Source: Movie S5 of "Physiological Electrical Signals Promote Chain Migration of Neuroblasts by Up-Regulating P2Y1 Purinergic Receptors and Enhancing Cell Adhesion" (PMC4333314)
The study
The authors culture neurospheres from the subventricular zone of adult C57BL/6 mice, and a human neuroblastoma line, in shallow Matrigel-coated chambers. They film cells with or without an applied direct-current electric field (EF), and test the role of the purinergic receptor P2Y1, using siRNA knock-down (KD) among other treatments.

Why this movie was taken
It belongs to the P2Y1 knock-down experiments on mouse neurospheres. The first frame is labelled "NO EF and P2Y1 KD control". This most likely means no field applied to a knock-down culture, but it could mean a control with neither field nor knock-down; the caption does not say. Single-panel, transmitted-light greyscale time-lapse with no fluorescent marker. The methods give one image every 10 min at 37 °C, but no clock or scale bar is seen in the frames supplied, so duration and scale are not confirmed.

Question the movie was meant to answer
In this control condition, how do the cells of the neurosphere behave over time, and is there any preferred direction or lasting contact between cells?

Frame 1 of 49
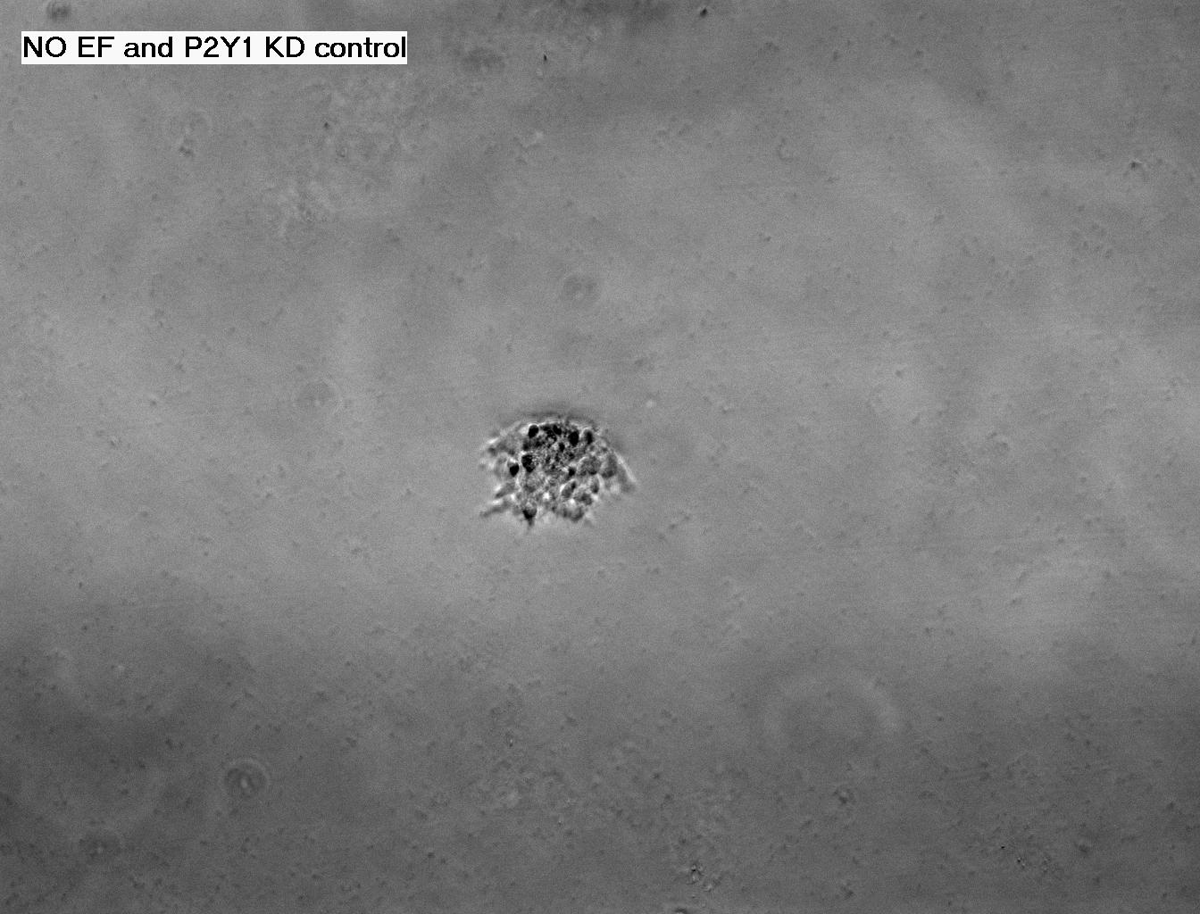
A single neurosphere, a clonal or aggregated ball of neural stem cells, progenitors and neuroblasts from the adult mouse subventricular zone, has settled on Matrigel. In the brain, neuroblasts from this zone travel in chains to the olfactory bulb, each extending a leading process, gripping its neighbours or the matrix, and pulling its nucleus forward by actomyosin contraction. On laminin-rich Matrigel, neurospheres usually flatten as integrin adhesion begins to compete with cell-cell adhesion, and cells crawl out. P2Y1, a Gq-coupled receptor for extracellular ADP, raises intracellular calcium and could tune both motility and contact. With no field applied, any directional bias must come from the cells or their substrate; the label leaves unclear whether P2Y1 is actually depleted here.

The sphere is already attached and starting to spread, but its cells are still held together. Individual cell bodies are distinguishable within it, and short pointed processes reach onto the matrix from its lower and lateral margins, while the upper margin is smoother. That asymmetry is only a starting shape, not evidence of directed migration. The dense dark bodies inside are possibly dying or rounded cells, though without a marker this is a guess. No clearly detached migrating cell is visible on the surrounding matrix, so later dispersal can be traced to this cluster.

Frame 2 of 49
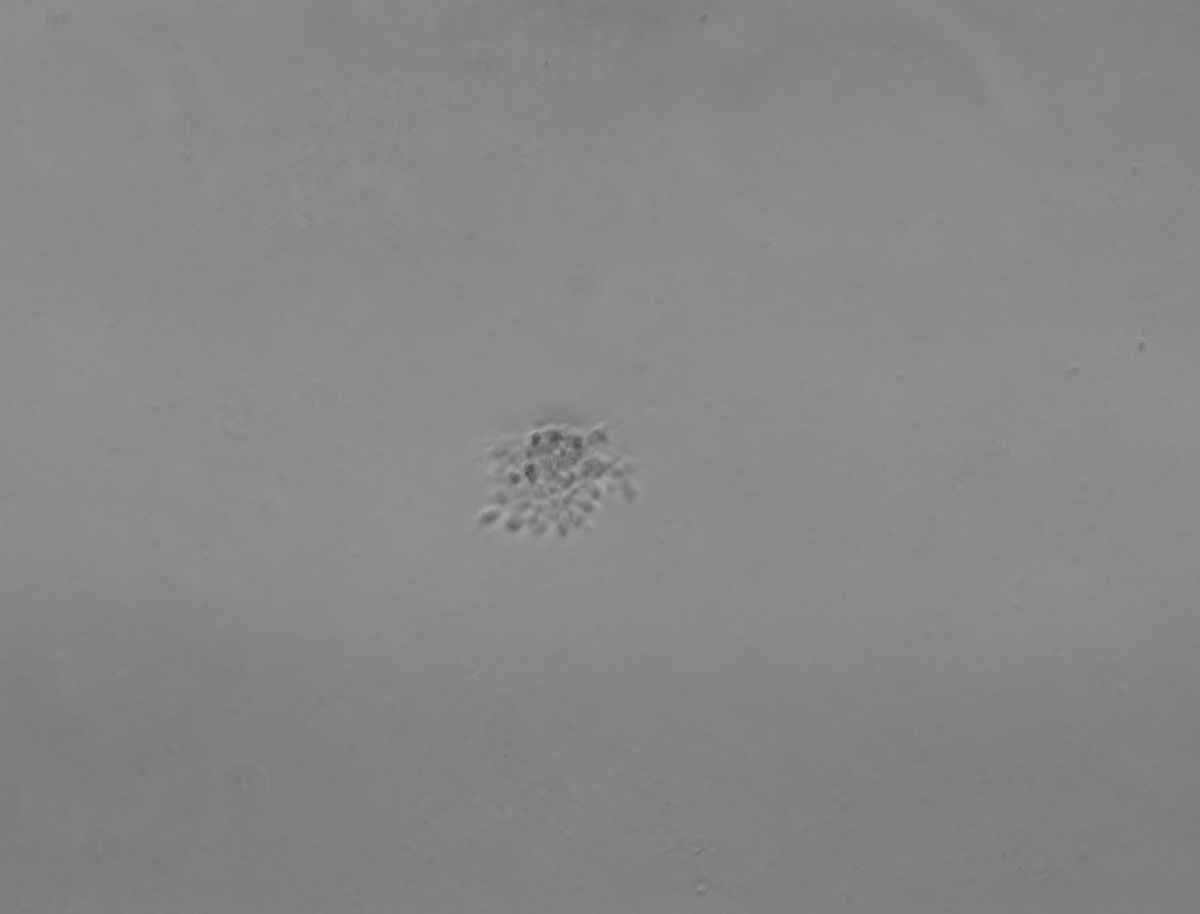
The neurosphere is beginning to loosen: cells at its rim are separating from their neighbours while staying within the cluster. Along the lower margin, compact bodies that were packed together now sit as distinct ovals with gaps between them. At the lower-left corner, a spindle-shaped cell body lies about where only a pointed process reached out before. That fits a leading process gripping the matrix and the soma then being pulled into it, though one interval cannot show the steps. Cells on the right flank also look more separate, and a short process now projects from the upper right, so the upper margin is not inert.

The dense dark bodies keep their arrangement in the upper core, so loosening is mainly peripheral, where cells can reach free matrix. Integrin traction is probably starting to outcompete cell-cell adhesion there. Net spreading is small once the whole-field drift is discounted, and the softer contrast may exaggerate the gaps. No cell has clearly left, and no direction is yet established.

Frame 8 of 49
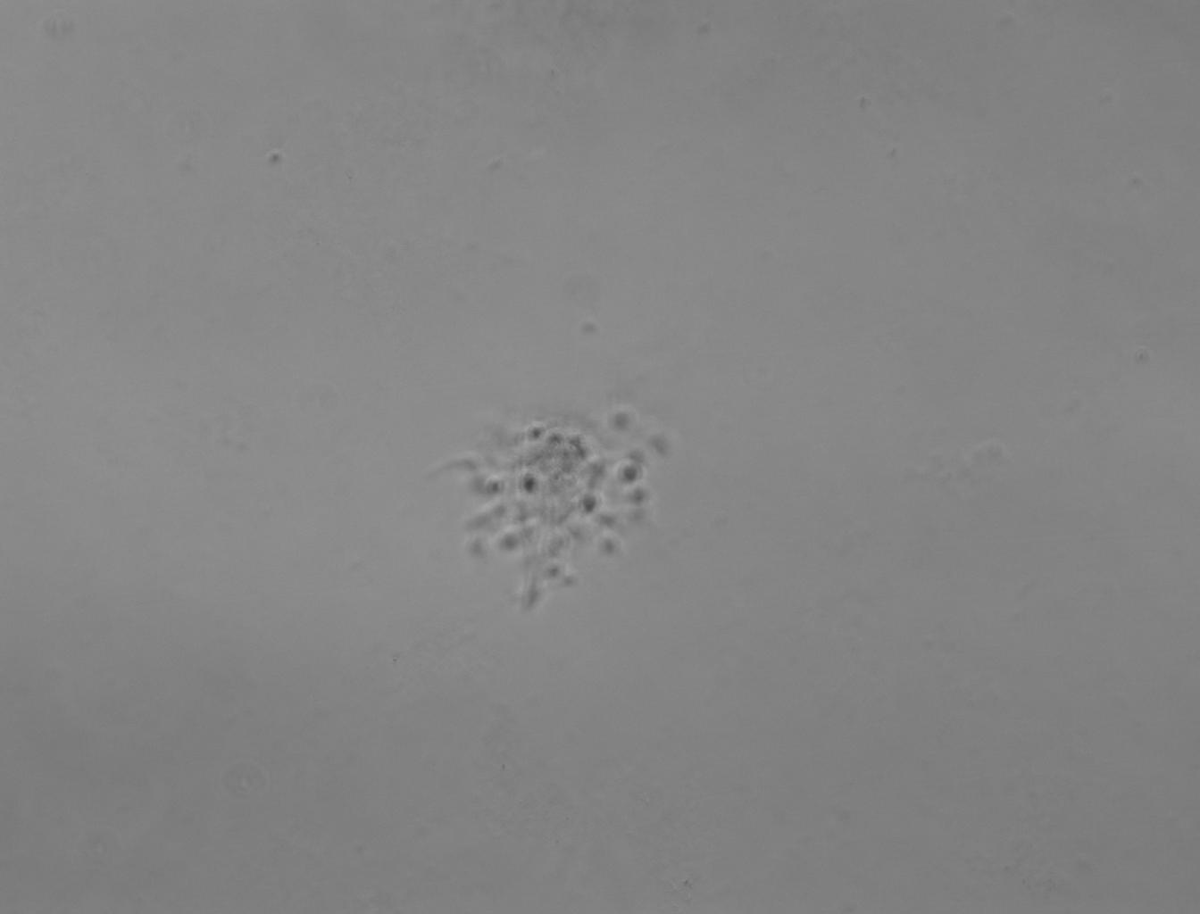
The neurosphere is now dispersing: its cells move outward over the matrix by separate routes and gaps widen between them, while a shrinking dense core stays in place. The spread is gradual. The flanks and the upper-right margin loosen first, and two cell bodies there end up beyond their neighbours. Later, a small group pushes out from the lower margin, its cells lying nearly in file. On the left, a cell has extended a long, thin process, probably a leading process probing for adhesion ahead of its soma. Integrin traction is probably overcoming cell-cell adhesion in deeper layers too, although pushing by crowded neighbours could contribute.

Cells advance left, right and downward, with the upper margin lagging, so dispersal is roughly radial, with no shared direction. Most still lie close to neighbours, but thin contacts cannot be resolved in this soft focus. Dark, compact bodies now also sit among the spreading cells, so darkness alone is weak evidence for the dying cells suggested earlier.

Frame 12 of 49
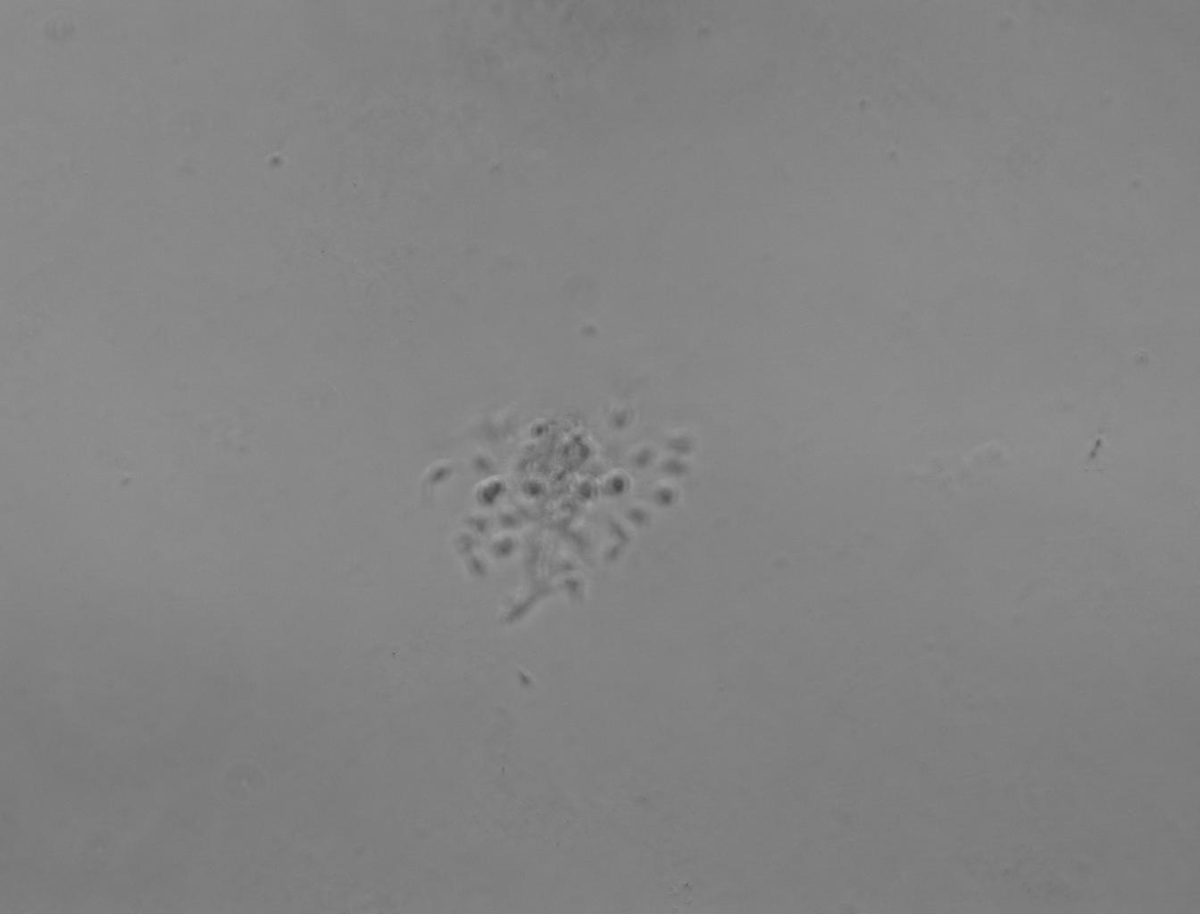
The neurosphere's outer cells are now migrating individually, and the left-hand cell gives the clearest view of how. Its long, thin process thickens into a spindle, and a compact soma then sits where the process had reached, separated from the cluster by bare matrix. This supports the earlier idea of a leading process followed by its cell body, probably drawn forward by actomyosin contraction. Below, a cell stretches outward while strands still run back to the core, so contact may persist there as a chain-like file, unlike on the left.

Right-flank cells also advance, but a large rounded cell among them shifts slightly back toward the core, so movement is not uniformly outward. The upper margin still lags, leaving dispersal uneven but without one shared direction. Left of the core, two bodies that already lay side by side press into a single two-lobed outline, so this is closing contact between neighbours and not evidence of a division. Two specks that appear abruptly far from the cluster are probably debris, not emigrants.

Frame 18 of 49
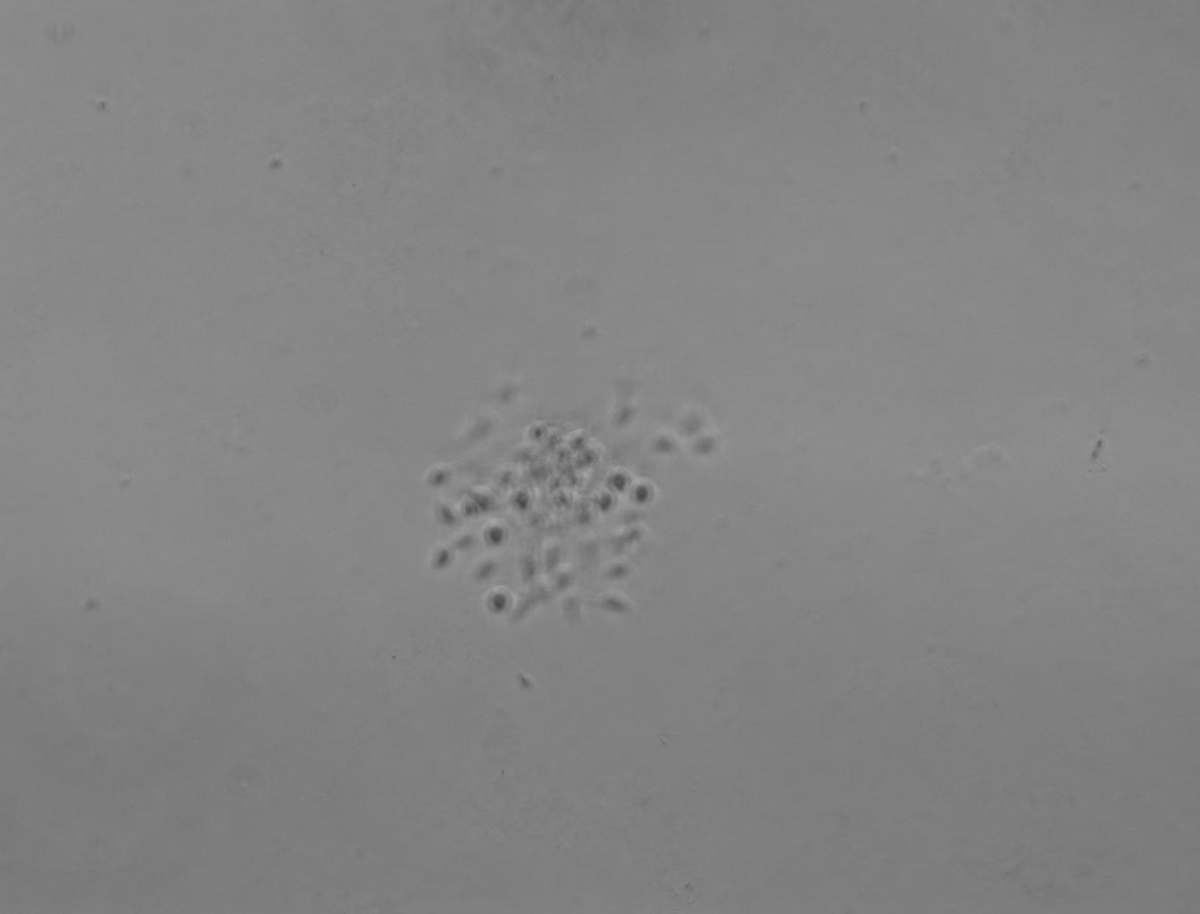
The neurosphere is now dispersing on every side, with cells advancing, changing shape and turning back independently. The upper margin, which had lagged, now releases two cells at the upper left. At the upper right, a cell that had already left the margin stays almost in place but elongates, and a faint process seems to reach outward ahead of it. Together they weaken any idea of a lasting bias away from that side. The leading left-hand cell swings downward and outward, then returns, ending with almost no net gain.

Rounding accompanies some pauses. A spindle-shaped cell at the lower-left edge becomes round with a bright halo within one interval, and a right-flank cell rounds while shifting back toward the core. Both probably lost adhesion or contracted; mitotic rounding is possible, but no division is seen.

The lower file has largely resolved into separate bodies, though a diagonal strand remains, so its contacts look mostly temporary. Three cells group at the upper right, and the two touching bodies left of the core shift around each other without parting.

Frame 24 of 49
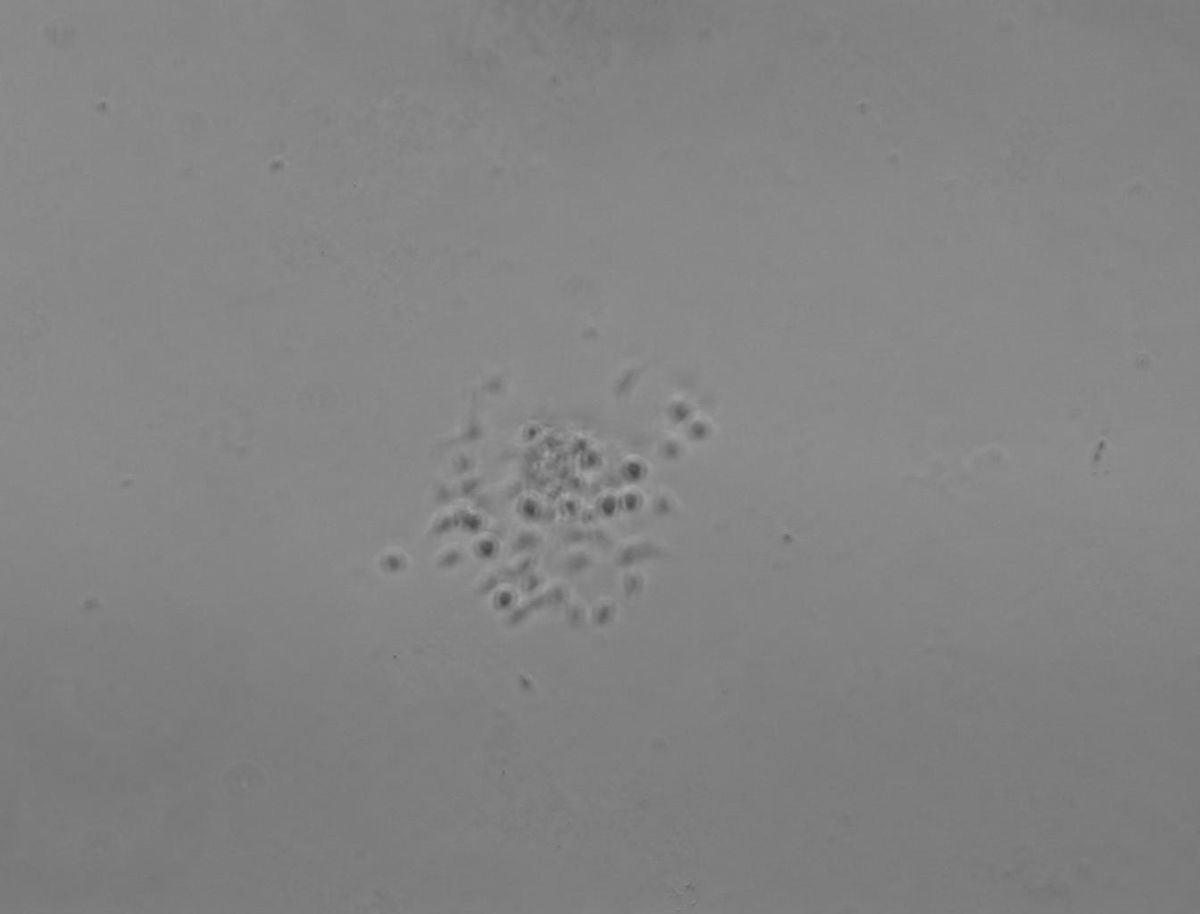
The neurosphere's cells keep migrating in bouts, and the lower-left margin shows one most clearly. A cell there stays almost in place at first, then elongates outward and advances over bare matrix, ending rounded and isolated. A second cell lines up behind it for a few frames but lags, and the gap widens. Following therefore looks brief, more like a chance alignment or a weak contact than a stable chain. The leader's rounding probably marks a contraction or weaker grip between steps.

The upper margin gives a second bout. A cell that had waited with a faint process ahead of it is found up to two soma widths farther out after a single interval, where that process had reached, as a spindle. A wait followed by a jump fits the saltatory advance described for neuroblasts, whose leading process stays active while the soma rests (PMC7838331), although the nucleus is not resolved.

Other cells extend from the right flank, so there is still no shared direction, while two right-flank cells end up close together near the core. The three upper-right cells remain neighbours, the third swinging from beside the others to below them. The lower diagonal strand persists, and the haloed lower cell stays round without dividing, which weakens the mitotic explanation.

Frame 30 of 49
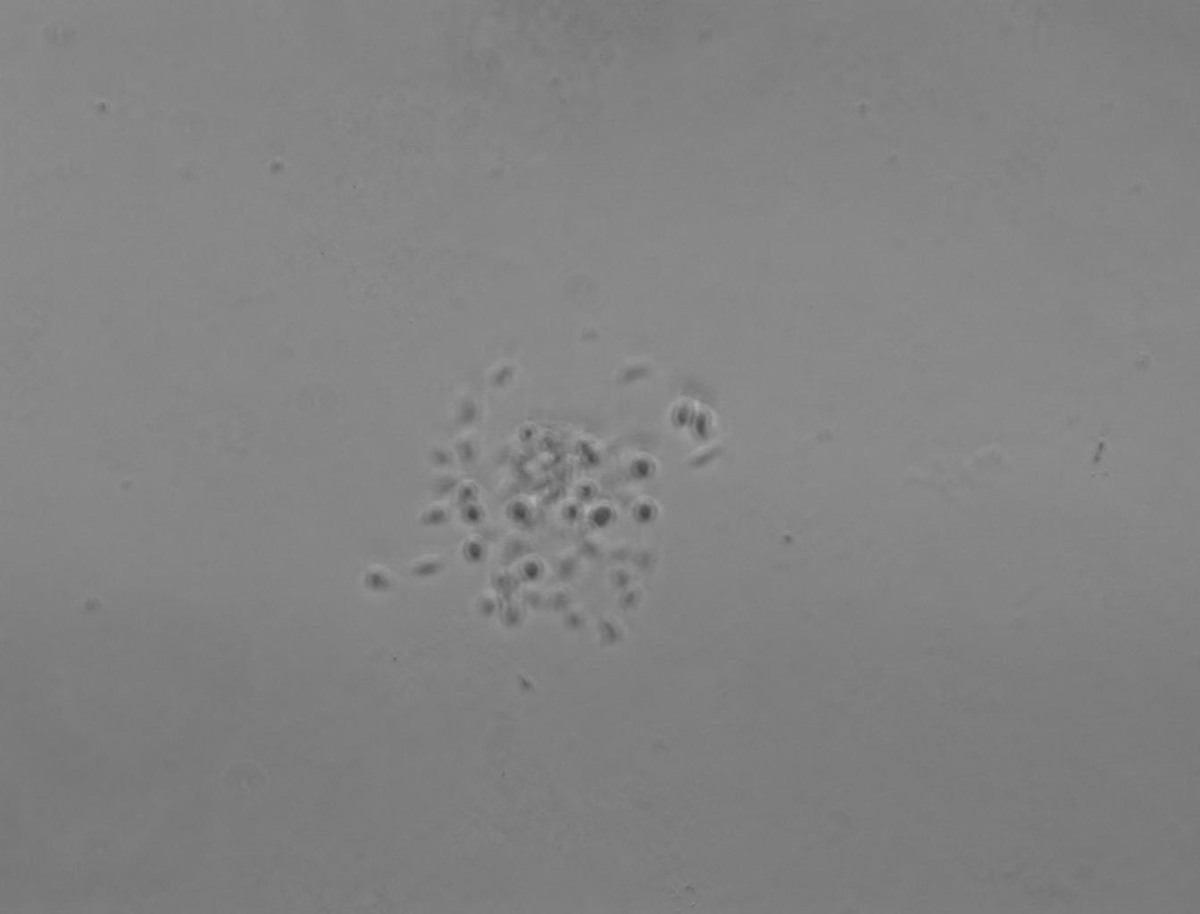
The cells now form, rearrange and break contacts while still migrating in bouts. At the upper right, the third cell closes on the other two and the trio packs so tightly that single bodies are hard to separate. A right-flank cell meanwhile moves up and outward, ending as a spindle just beside them. Local adhesion or a secreted attractant could cause this, but chance encounter remains possible.

Contacts elsewhere fail: the lower diagonal strand, which had seemed durable, breaks into separate bodies, and the two close right-flank cells part.

At the lower left, the leader advances early and then nearly stops. The follower pauses, elongates and trails along a similar path, narrowing the gap slightly, so the alignment has resumed without contact.

The haloed lower cell turns irregular and two-lobed, loses its halo, and several smaller bodies then lie around its place. Respreading, division and fragmentation all fit, because soft focus hides which bodies came from it. Another cell nearby rounds up. Movement still shows no shared direction.

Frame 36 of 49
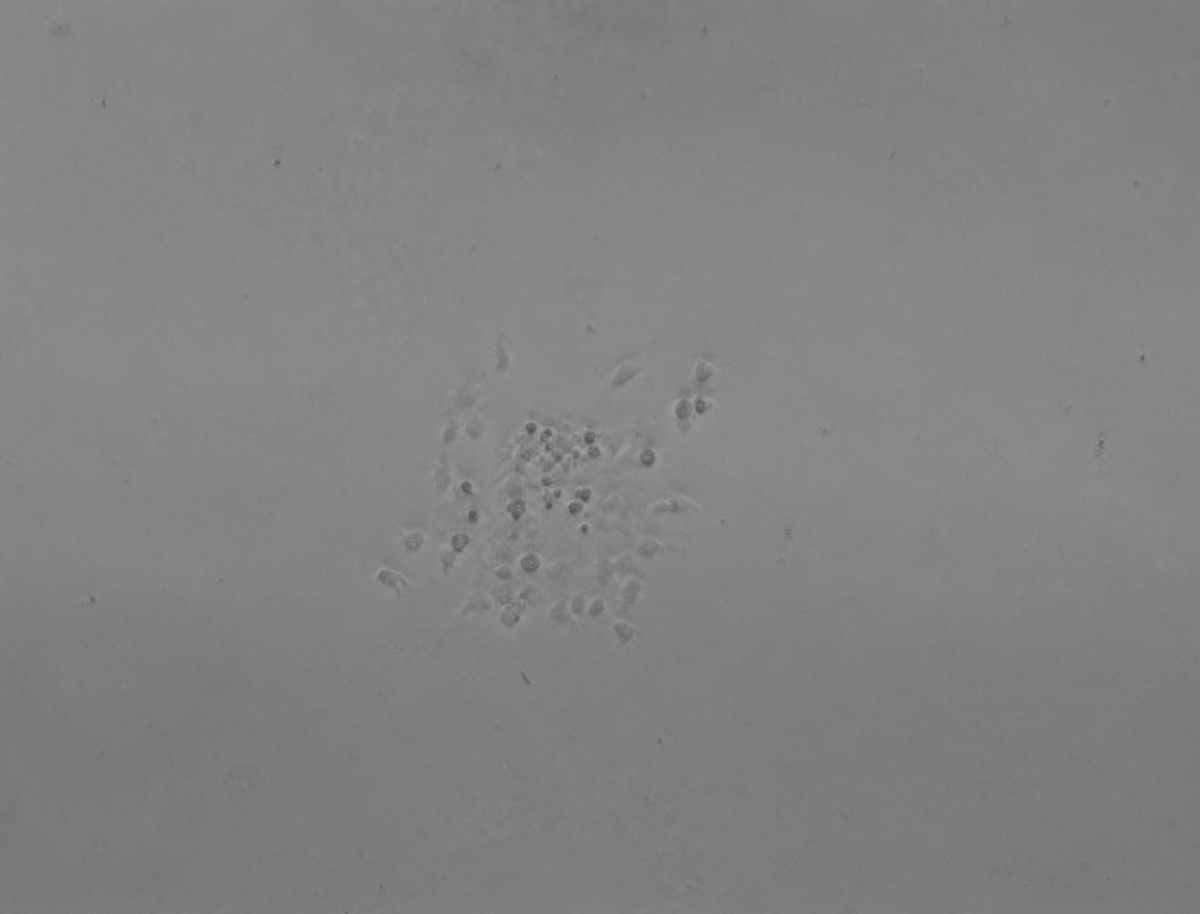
The follower at the lower left touches the leader and then draws back. It turns, rounds briefly, then elongates until a thin process bridges it to the leader, but its soma is already moving away. One interval later the bridge is gone, and the follower ends beside the round cell behind it; the gap between the two somata widens by about half. The leader barely advances and keeps a forked rear. A contact followed by retreat argues against a chain and could be contact inhibition of locomotion, though recoil of a process that lost its grip would look similar. A left-flank cell meanwhile drifts down toward the leader.

At the upper right, one cell slides up and out of the trio while the neighbouring spindle closes in from below and slips partly beneath the remaining pair, so partners reshuffle without dispersing.

A round right-flank cell turns lobed and irregular, then gives way to a flat, elongated one with processes. Respreading is likeliest; no daughter pair is resolved.

Sharper focus reveals many thin, flat cells around the compact dark bodies, so earlier rounding and bare gaps judged in soft focus need caution. The outer margin moves little, with no shared direction.

